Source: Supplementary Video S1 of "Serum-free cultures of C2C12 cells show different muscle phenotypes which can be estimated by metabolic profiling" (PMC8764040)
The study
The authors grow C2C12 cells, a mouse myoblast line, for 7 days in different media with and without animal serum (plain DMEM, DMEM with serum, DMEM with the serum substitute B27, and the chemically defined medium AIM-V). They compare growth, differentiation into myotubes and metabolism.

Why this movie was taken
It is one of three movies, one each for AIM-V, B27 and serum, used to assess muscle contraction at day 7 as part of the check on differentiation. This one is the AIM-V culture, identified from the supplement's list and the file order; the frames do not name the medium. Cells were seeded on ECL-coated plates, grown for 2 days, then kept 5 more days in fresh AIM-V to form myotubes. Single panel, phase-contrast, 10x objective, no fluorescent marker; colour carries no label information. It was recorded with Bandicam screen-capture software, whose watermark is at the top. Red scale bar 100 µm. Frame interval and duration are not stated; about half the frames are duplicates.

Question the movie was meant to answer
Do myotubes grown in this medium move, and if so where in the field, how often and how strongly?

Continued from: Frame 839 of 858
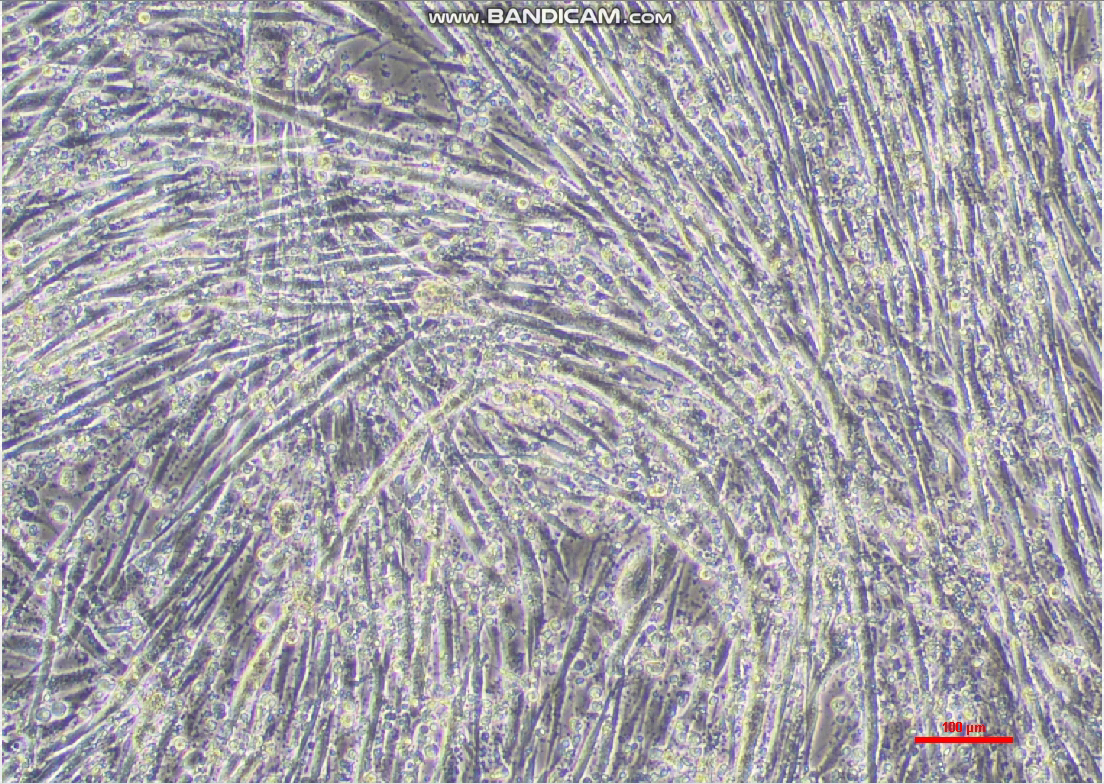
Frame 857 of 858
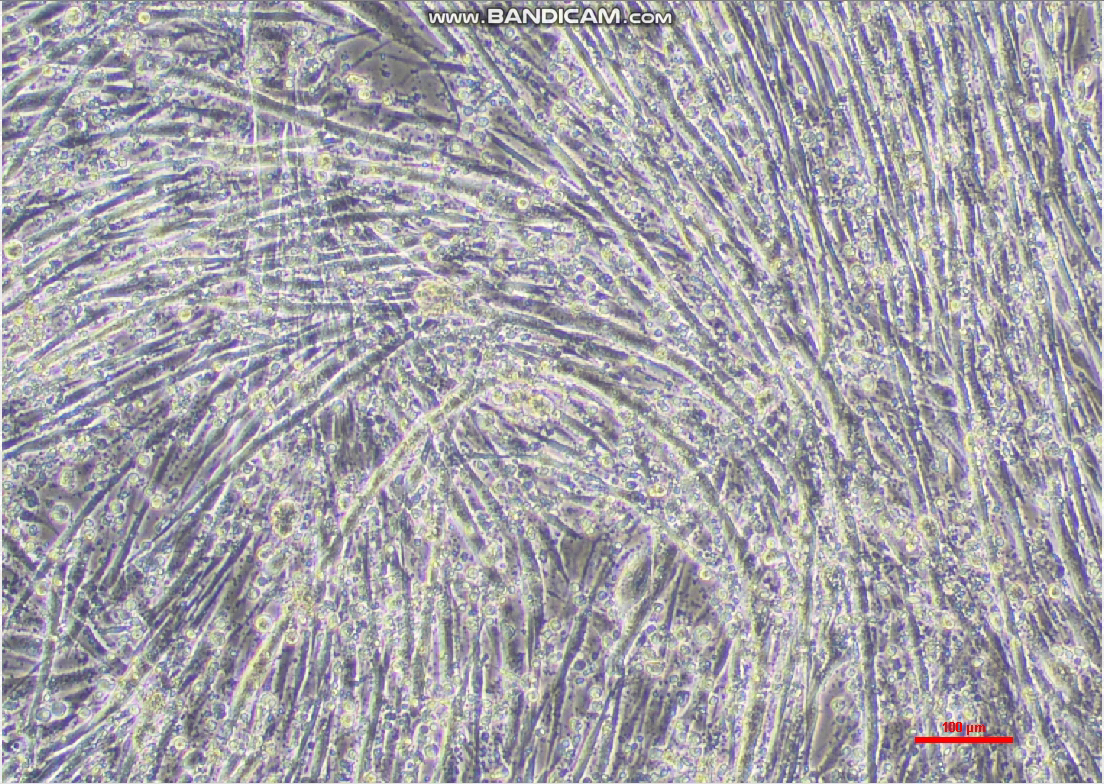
The strip twitches once more in full and is contracting again as the recording stops, so its rhythm has not ended on its own. Frame 857 itself catches a contraction, with the parts above and below the crossing drawn inward.

The parallel bundles beside the swirl remain silent. Where fibres lie side by side, one firing alone should slide past its quiet neighbours and shear the small round bodies attached along their borders. Those bodies keep their alignment, as does the fork where two fibres meet a thicker one. The fork may be a branched myotube formed by fusion or simply overlapping cells; a strong pull in any one arm should shift it along that arm, and it stays put. The culture therefore ends with one spontaneously contracting strip in a sheet of mostly still, myotube-like fibres, whose own capacity to contract remains untested.

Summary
C2C12 myoblasts that leave the cell cycle are known to align, fuse into myotubes and assemble sarcomeres. Depolarisation then releases calcium through Cav1.1 and RyR1, myosin shortens the fibre, and SERCA restores rest. By day 7 this culture, taken to be the AIM-V one, had reached the aligned, myotube-like stage: long fibres lie in parallel bundles on one flank and in arcs converging on a swirl, with flat cells in the gaps and many refractile bodies on top.

One site works as muscle throughout the recording. A narrow strip at the swirl's centre, crossing the upper end of the thick slanting fibre below the granular clump, twitches about 90 times between frames 1 and 857. Points on either side of the crossing are drawn inward together and return before the next beat. The slanting fibre is only nudged at the crossing, and nearby fan and arc fibres are dragged passively. The clump hardly moves, and the gap fibres and parallel bundles show no beat. Nuclei, striations, calcium and voltage are not visible, so fusion, sarcomeres and the trigger remain inferred.

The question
Yes, myotubes move, but in this field only at one place, covering about two per cent of the area. The strip beats about once every 9.5 frames, slightly faster before frame 488 (about 9.4) than after frame 533 (about 9.9). Each side moves inward by about 0.7 µm, so the roughly 100 µm between them shortens by about one to one and a half per cent; overlapping still cells make this a low estimate. Two beats, near frames 478 and 760, were clearly weaker, and the stroke hardly fell overall. Regular movements of 0.1 µm in step with this strip would have been detected at the other places tested, but rare, unsynchronised or isometric contractions could be missed. The rate per second is unknown because the frame interval is not stated. The films of the B27 and serum cultures also show twitching fibres, so one field each cannot rank the media.

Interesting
1. The active strip crosses the slanting fibre at the swirl, where directions of alignment meet. In C2C12 cells selected not to differentiate, stationary alignment defects build crossed layers (PMC10019763), so crossing fibres here may arise similarly. A fibre lying over others might be less tightly held and show its twitch more. Confidence is low. Confocal stacks with a myosin stain, and mapping of beating sites against alignment in many fields, would test it.

2. The rhythm is steady while strength occasionally drops. Spontaneous contraction in primary mouse myotubes has been linked to calcium changes and to acetylcholine receptors opening without a nerve (PMC6190753). Here the pacemaker is unknown. Imaging calcium and voltage while blocking acetylcholine receptors, sodium channels or Cav1.1 in turn would separate the timing step from the release step.

3. Neighbours of the same age and in the same medium stay silent. They may be immature, unexcited, or held fast, and the flat cells between them may be reserve cells or myoblasts that never fused. Confidence is low. Pacing and caffeine during calcium imaging, then staining for sarcomeric actinin, Pax7 and myogenin in the same field, would tell these apart.

